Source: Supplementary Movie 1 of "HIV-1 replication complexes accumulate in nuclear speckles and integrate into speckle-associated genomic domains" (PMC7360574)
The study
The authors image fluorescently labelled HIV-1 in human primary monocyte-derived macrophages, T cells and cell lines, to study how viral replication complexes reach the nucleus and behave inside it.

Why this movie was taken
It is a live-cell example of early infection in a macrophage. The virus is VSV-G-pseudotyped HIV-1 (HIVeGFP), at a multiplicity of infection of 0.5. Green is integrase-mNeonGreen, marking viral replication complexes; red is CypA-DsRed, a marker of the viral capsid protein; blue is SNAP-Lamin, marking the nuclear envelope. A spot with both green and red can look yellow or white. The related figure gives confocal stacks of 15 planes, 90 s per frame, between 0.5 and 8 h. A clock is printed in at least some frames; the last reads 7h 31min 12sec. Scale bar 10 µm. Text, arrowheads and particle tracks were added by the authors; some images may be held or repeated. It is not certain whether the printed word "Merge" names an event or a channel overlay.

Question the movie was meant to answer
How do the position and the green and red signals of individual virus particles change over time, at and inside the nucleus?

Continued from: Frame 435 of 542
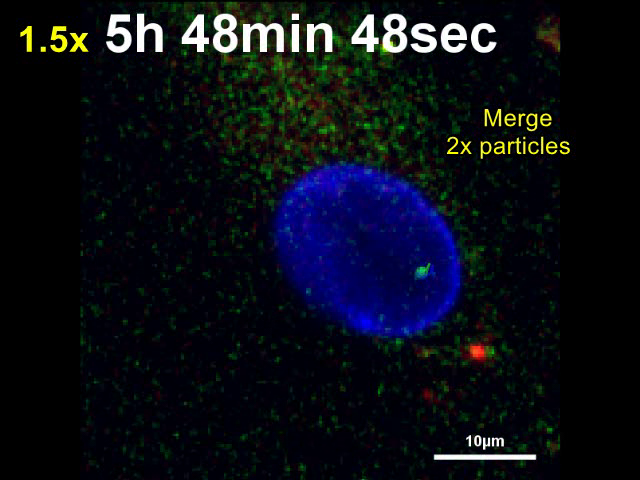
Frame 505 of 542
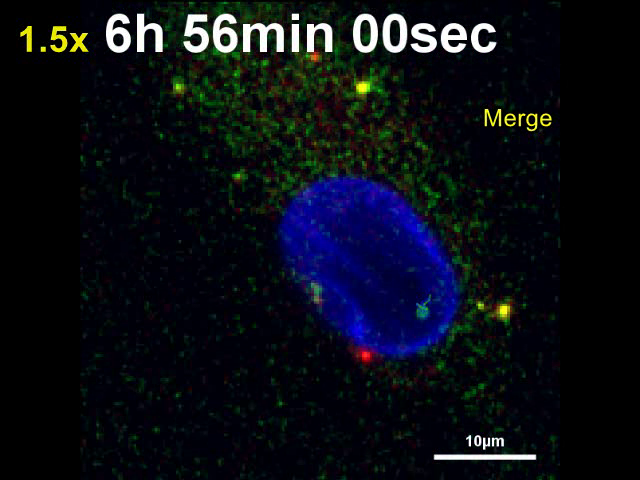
The two replication complexes now behave as one body, since they stay together for more than an hour while the nucleus deforms around them. A single integrase spot persists, without evident CypA-DsRed, about 2–3.5 µm from the nearest lamin. It shifts roughly 2 µm toward the nearby nuclear pole beyond nuclear drift, much of which reshaping or slight rotation could explain. When the lamin fold returned earlier the pair changed spacing; here a fold returns and the opposite side indents from about 6 h 20–24 min, the nucleus being narrowest, by about 2 µm, at 6 h 33 min. Yet no second spot separates. That makes chance stacking in depth less likely and supports joint tethering or clustering, perhaps at a speckle, though neither fusion nor a speckle is shown.

The large CypA-DsRed-rich particle returns to the rim by 6 h 56 min, its signal still strong. At the indentation, CypA-DsRed-rich signal, at times with integrase, arrives along the rim by about 6 h 20 min and stays, then elongates with its markers slightly offset. It could be docking, or two adjacent particles; import or capsid loss is not shown.

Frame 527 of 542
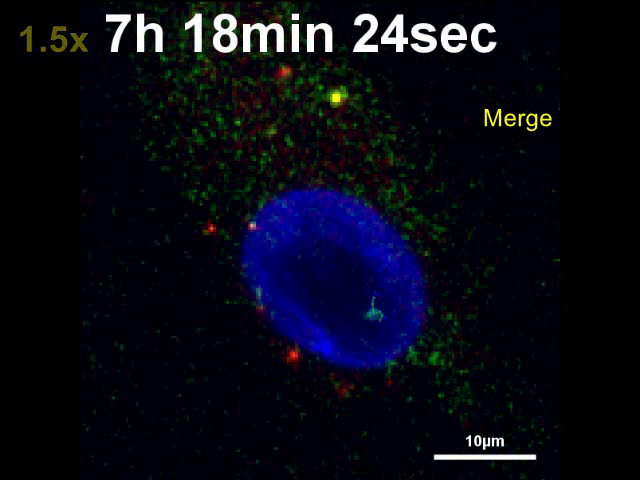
The joined replication complexes stay together while the nucleus rounds up and its load apparently eases. The lamin crease fades and the indented side fills out by 7 h 5–12 min, yet a single integrase spot remains without evident CypA-DsRed, although the track partly covers it. It shifts nearly 5 µm, but about 3.5 µm of that is nuclear drift. The rest brings it inward to roughly 4–4.5 µm from the nearest lamin, which nuclear widening could largely explain. Staying joined through both folding and relaxation strengthens the case for shared tethering.

The dual-marked signal at the formerly indented rim keeps contact as the envelope moves outward, making nearly an hour in all. Its markers repeatedly separate side by side, so two adjacent particles are likelier than one losing capsid protein. The large CypA-DsRed-rich particle lies about 2 µm off the rim by 7 h 18 min, again without import. A new dual-marked particle holds at the rim from 7 h 12 min, possibly an early docking.

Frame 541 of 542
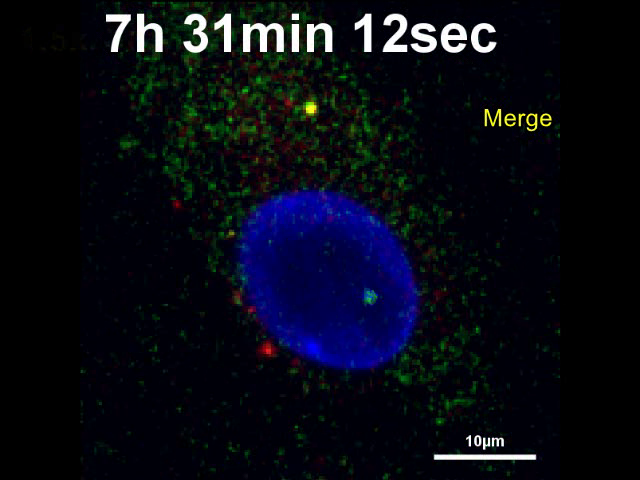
The joined replication complexes stay together inside the nucleus to the end, nearly two hours after they met. From 7 h 25 min, with little of the track left, a single integrase spot shows no evident CypA-DsRed. A bright cytoplasmic particle keeps both markers, so CypA-DsRed can still be detected, but the diffuse cytoplasmic CypA-DsRed has fallen to about a third of its starting level. Bleaching could therefore hide a faint remnant on the complex, so its absence is less certain now than earlier. The complex shifts nearly 2 µm relative to the nucleus but remains about 4–4.5 µm from the nearest lamin as the envelope smooths, so it is probably still tethered. Integration or gene expression is not reported here.

The early docking I suggested near the far pole is not supported: that particle leaves the rim by 7 h 25 min and dims about 1 µm outside. A CypA-DsRed-rich spot deep within the outline at 7 h 25 min, then a dual-marked one at 7 h 28 min, is gone by 7 h 31 min, probably passing above or below the nucleus. Particles at the side rim, and the large CypA-DsRed-rich one nearby, show no entry.

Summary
In this macrophage, HIV-1 replication complexes appear to reach the nucleus through an intact envelope and then stay inside as it deforms. From other work, the capsid carries the reverse-transcribing genome to nuclear pores. The first marked complex sat at the lamin rim with a trace of CypA-DsRed, appeared mostly integrase-only by about 1.5 min, stayed at the rim until at least 14 min and lay about 3 µm inside by 35 min. The authors label a second complex as uncoating at 1 h 34–41 min and importing around 1 h 54 min, while their description puts its entry at about 1 h 15 min. I could trace it only from about 1 h 57 min. Both then largely moved with the drifting, rotating, folding nucleus, as tethering would predict. They briefly went undetected around 2 h 19 min and returned by 2 h 25 min. They came together soon after 5 h 36 min and stayed as one integrase spot until 7 h 31 min. Most other particles that touched the rim kept CypA-DsRed and showed no confirmed entry.

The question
The movie answers it partly. The first complex supports the sequence best: weak CypA-DsRed loss at the rim, a pause, then inward movement with integrase kept (frames 1–83). Inside, both complexes lack evident CypA-DsRed, stay mostly confined, then join (frames 195–435) and remain together (frames 505–541). The second complex is the clearer case for lacking the marker, because its CypA-DsRed stays at background from 1 h 57 min while other particles are bright; the first complex's track marker adds to that signal. Diffuse CypA-DsRed falls to about a third by the end, so late absence could partly reflect bleaching. The first complex's initial trace was faint, projection could misplace particles in depth, and the second entry was not followed. CypA-DsRed loss may mean capsid loss or displacement of the marker from a remaining lattice.

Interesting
1. Lamin folds form and fade repeatedly (frames 151, 217 and 297; absent in 541), and the complexes shift and change spacing with them, from about 2 to 5 µm and back (frames 222–245). The folds are clear; changing cytoskeletal load on chromatin is a guess. Inhibiting actomyosin or microtubules while labelling chromatin would test whether nuclear deformation moves the complexes.

2. Particles with strong CypA-DsRed contact the rim without visible import, including signal held for nearly an hour until 7 h 18 min and a spot held for 20 min from 4 h 14 min. They may be in endosomes, defective or waiting at crowded pores; in HeLa-derived cells, cores docked for hours without losing CypA-DsRed also failed to enter (PMC7693591). The contact is fairly certain, though particle identity is not. A fusion reporter with labelled pores would separate these possibilities.

3. Before joining, the deeper complex moved about 4 µm outward beyond nuclear rotation, when folds had faded (frames 365–435). Recruitment to a shared compartment is plausible; my confidence is moderate. Labelling speckles and chromatin loci, and comparing CPSF6-binding capsid mutants, would test this.

